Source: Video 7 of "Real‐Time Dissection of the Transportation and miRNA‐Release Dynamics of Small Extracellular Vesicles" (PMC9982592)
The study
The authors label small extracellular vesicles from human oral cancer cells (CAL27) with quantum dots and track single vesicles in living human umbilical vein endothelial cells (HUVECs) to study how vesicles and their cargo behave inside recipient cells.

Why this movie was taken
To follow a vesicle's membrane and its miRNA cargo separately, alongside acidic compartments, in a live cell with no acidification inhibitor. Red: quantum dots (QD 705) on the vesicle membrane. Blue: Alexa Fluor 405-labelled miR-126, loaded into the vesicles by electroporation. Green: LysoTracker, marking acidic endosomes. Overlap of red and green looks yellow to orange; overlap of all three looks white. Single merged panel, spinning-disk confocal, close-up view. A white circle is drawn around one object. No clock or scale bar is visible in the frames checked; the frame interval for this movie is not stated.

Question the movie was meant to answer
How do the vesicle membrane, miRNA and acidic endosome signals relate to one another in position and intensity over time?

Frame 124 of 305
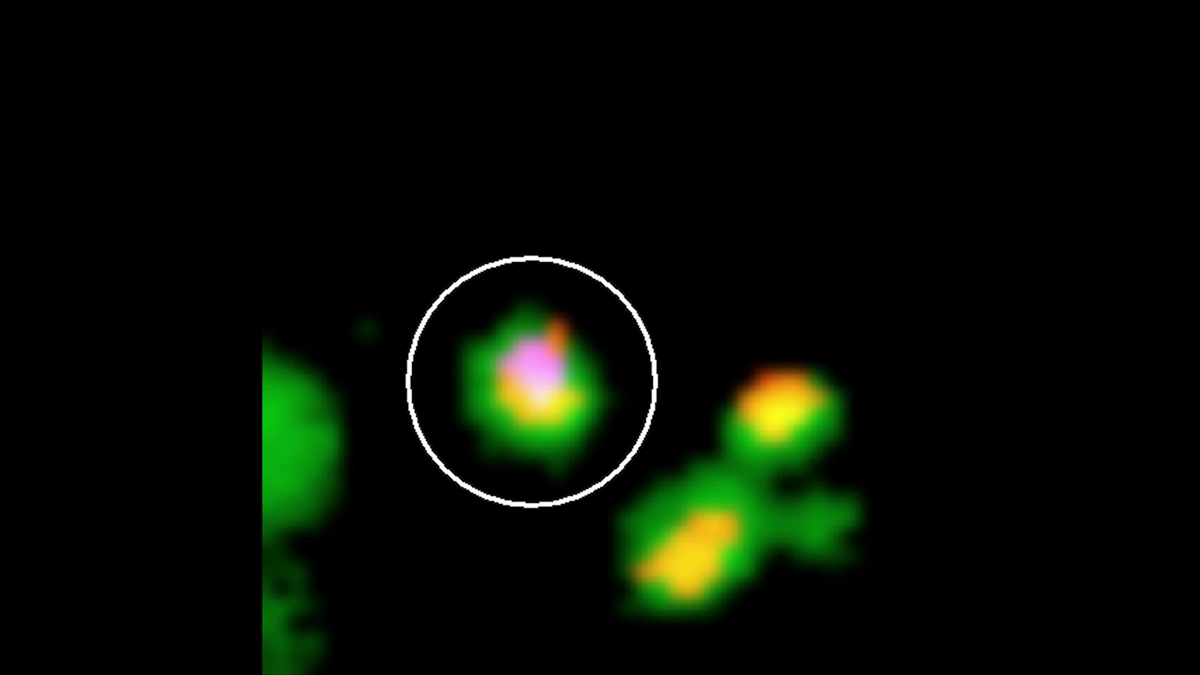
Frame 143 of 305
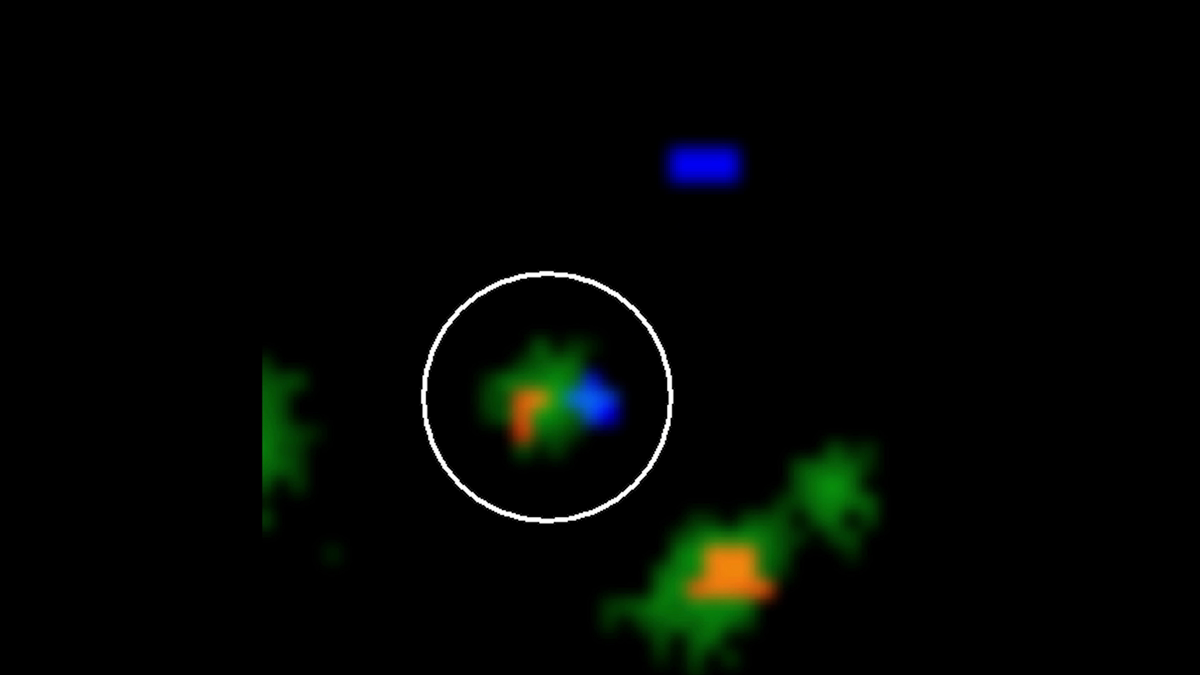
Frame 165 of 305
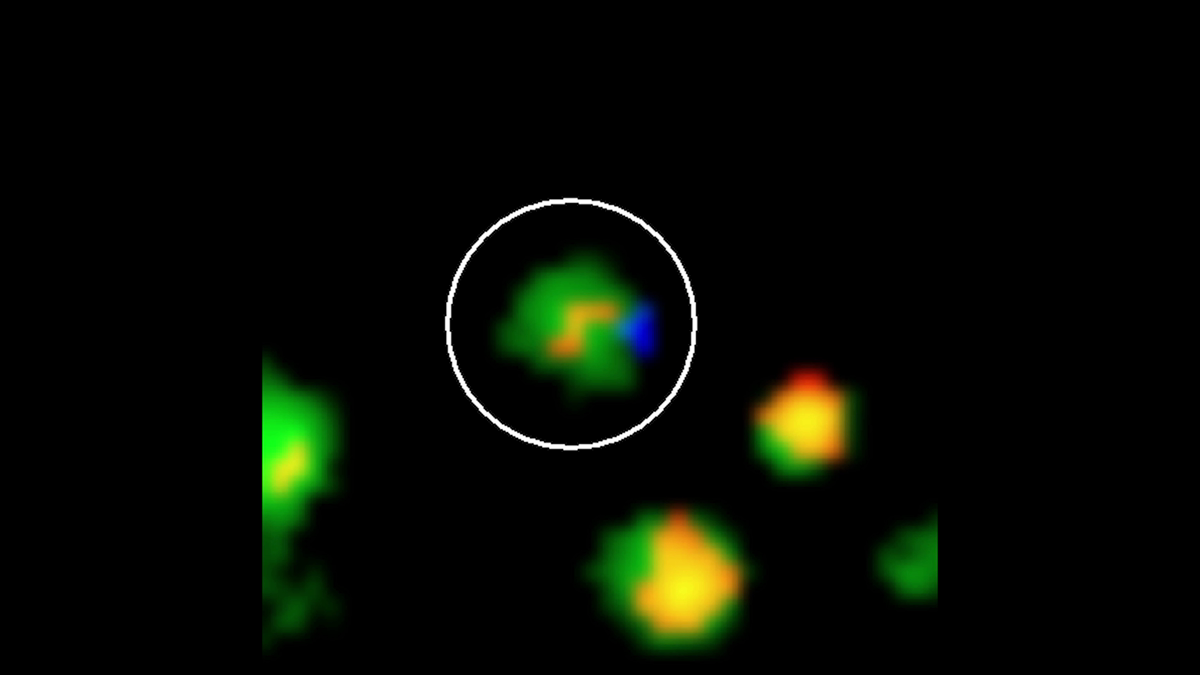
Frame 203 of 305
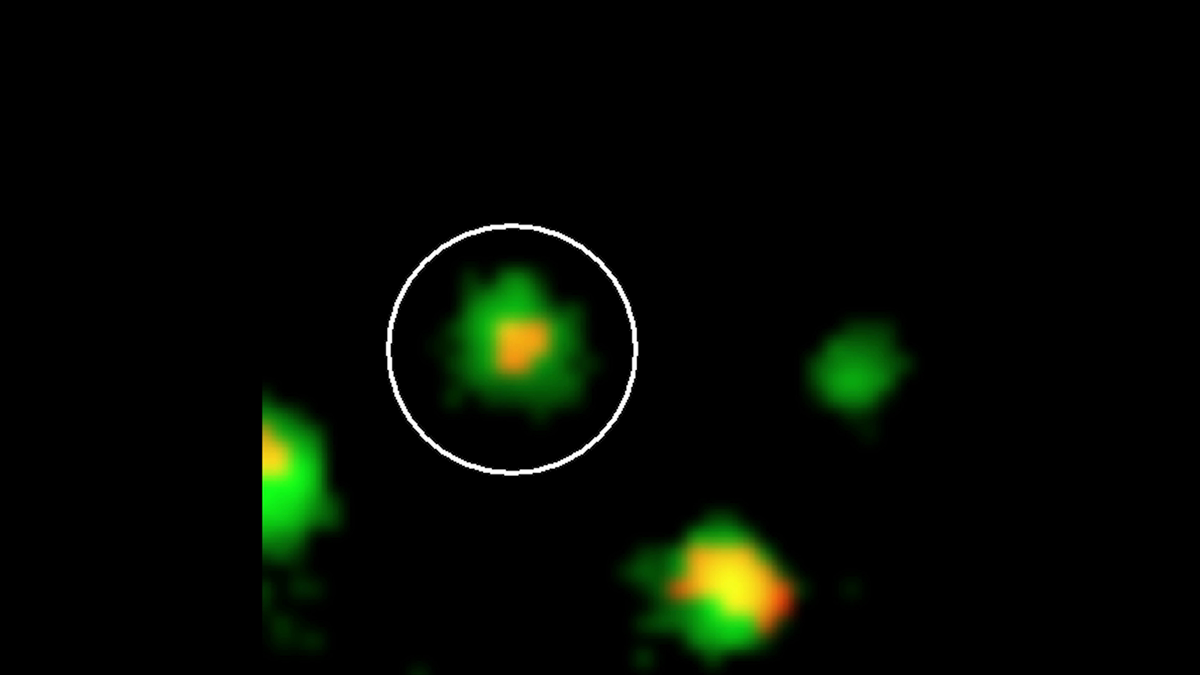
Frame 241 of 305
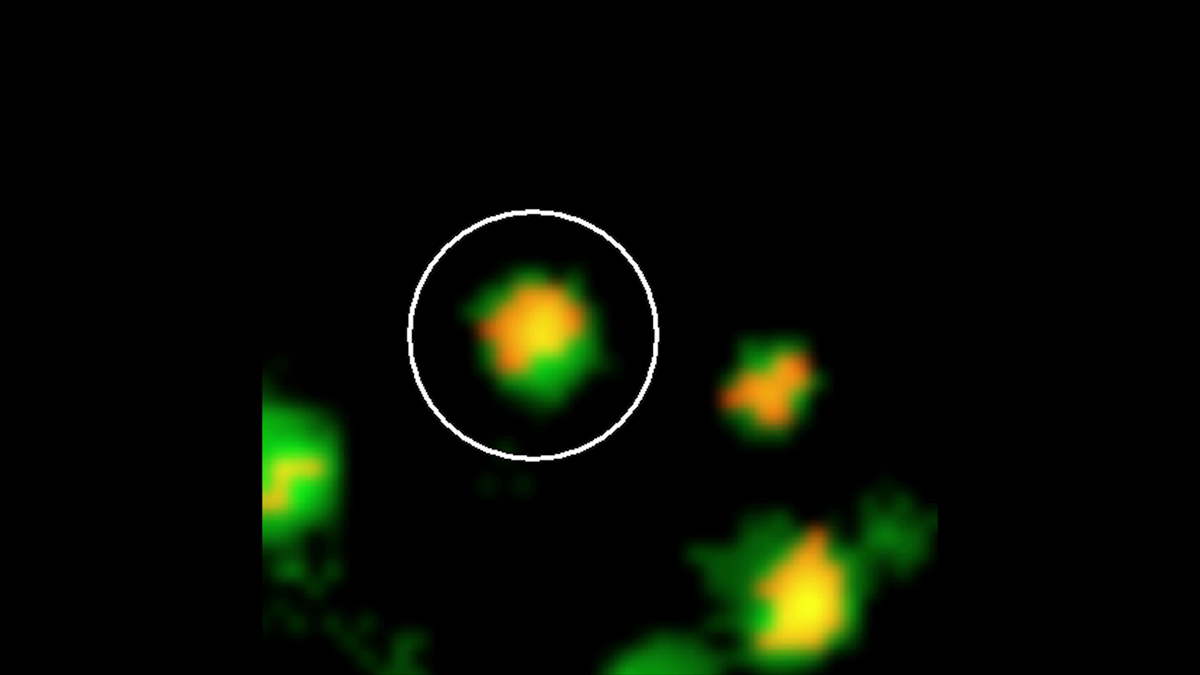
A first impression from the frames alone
MiR-126 changes from a core position to a lasting one-sided position as a longer movement ends. Frames: miR-126 lies mostly over membrane label at frames 121-124. It lies at the side by 131 and in most later sampled frames with signal (143, 148, 157, 165, 200, 209, 218), partly beyond LysoTracker. Inference: cargo may have left its vesicle but stayed in the endosome, the endosome may have turned, or cargo may occupy a separate lumenal domain. A switch in cargo-membrane geometry before final signal loss could mark an intermediate release step.

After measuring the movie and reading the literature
RNA cargo shifts sideways, but not first time
In one endosome the labelled RNA moves from over its vesicle's membrane label to one side as a short run ends, and mostly stays there until it fades, but it had been on that side twice before and come back, so the shift alone does not show a step of release.

First, what could not be tested. No neighbour carries enough blue at frame 127 to check colour registration there, and I found no bead registration in the paper. Everything below rests on one endosome, with one similar case in Video 8.

The authors follow the membrane (red) and miR-126 (blue) of tumour vesicles inside an acidic endosome (green). The first reader saw the RNA go from the core to one side at about frame 127 and suggested an intermediate before release.

The shift is there. Median blue-red offset is 8 px in frames 109-126 and 41 px in 127-140, about 0.26 um by estimate. It builds as a run ends, and afterwards exceeds 25 px in 68 of 79 frames with measurable blue, against 27 of 122 before. Display threshold does not explain it.

But the RNA did not start in the core. It was 45 px to the side in frames 1-15 and 40 px in 88-94 (six frames, next to dim ones), and overlapped in 95-126. The overlap in 21-85 is less certain because a touching endosome's red entered the circle. Cargo that parts and realigns has not been released; a true release stage beginning at 127 is neither shown nor excluded.

The likeliest reading is separate RNA and membrane zones in one endosome that turns or rearranges. Turning predicts that red and blue move oppositely about the green centre. They do in x (raw rho -0.28, p 0.07; smoothed -0.53) but not in y, and red moves far less than blue. Offset change does not follow travel. Turning is thus partly supported at best. Endosome rotation (PMC11304332) and RNA-carrier separation inside endosomes (PMC12217163) are both known.

A fixed colour shift probably contributes: the right neighbour's blue is also displaced, by a median 20 px. The circled offset exceeds it in 13 of 13 frames, by a median 26 px, and a fixed shift cannot come and go. In Video 8 the circled offset closes, reopens and changes direction while one neighbour's stays steady.

The paper already reports RNA lingering beside the endosome, marked from 262 s, which I match by eye to about frame 193-200. Its panels at 0, 132 and 203 s show sideways blue in circles drawn as colocalised, unremarked. What remains new is modest: in this endosome, parting precedes the declared separation and reverses, so parting alone is weak evidence of release. Bleaching remains open for the final loss of blue, since neighbours lose theirs by about frame 32.

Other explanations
(1) Release intermediate starting at 127 (0.15). For: longest side episode (68 of 79 frames), more blue outside green, blue later gone; blue moves more than red. Against: the same side position at 1-15 and 88-94, followed by overlap in 95-126. (2) Fixed colour shift or chromatic error as the main cause (0.2; a partial role is likely). For: emission filter wheel; isolated right neighbour in frames 1-15 also has blue to the right, median 20 px, range 7-37, n=13 frames. If 20 px is a constant shift, the side offset shrinks to about 21-29 px and the 'core' becomes about -15 px. Against: circled offset exceeds that neighbour's in 13 of 13 frames by median 26 px, and a constant cannot produce 5 px in 95-126. The second neighbour is variable (median 25, -26 to 44 px; n=14, touching the circle in that measure), showing the noise. Red-green offset of neighbours is unchanged across 127 (5.6, 6.5 px), but that does not test blue. (3) Motion lag between channels (0.05): |rho|<=0.14 with velocity. (4) Several vesicles, focus changes, a second object, or RNA stuck outside vesicles (0.05 alone): the dim frames 86-87 lie next to 88-94; Fig. S8g shows RNase lowering miR-126 to about 78%, so some RNA may be unprotected. Final blue loss may partly be bleaching: neighbours' blue is mostly gone by about frame 32 and field blue falls 49 to 13 under HCQ, but red and green fall too.

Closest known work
Nearest: PMC9982592 (opened, source), same endosome, reports miRNA lingering beside it after separation; left over is that a side offset occurs earlier and closes again. PMC12217163 (opened): lipid and siRNA of lipid nanoparticles separate within single endosomes, with siRNA sometimes a tethered focus; warns of channel misalignment from filter-change delays. Differs: synthetic carrier, no reversible geometry in the passages read. PMC11304332 (opened): endosomes rotate in discontinuous 3D steps in runs and pauses; differs: gold nanorods, no RNA. Search abstracts only: PMC5638882, PMC9512794 (rotation of cargo and phagosomes), PMC7994380, PMC13171887 (EV content delivery rare or undetected).

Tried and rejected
Threshold artefact: rejected. Duplicate frames: none. Motion lag: not supported. Red/green registration jump at 127: none. Offset change tied to travel: not found. Offset tied to field position: x rho +0.45 in 88-165 but -0.44 in 127-265. Rigid turning: x agrees, y does not. Withdrawn from my first version: counting the change near 83-88 as a clean, equal-sized precedent, since a touching endosome and dim frames affect it. A check failed on an import.

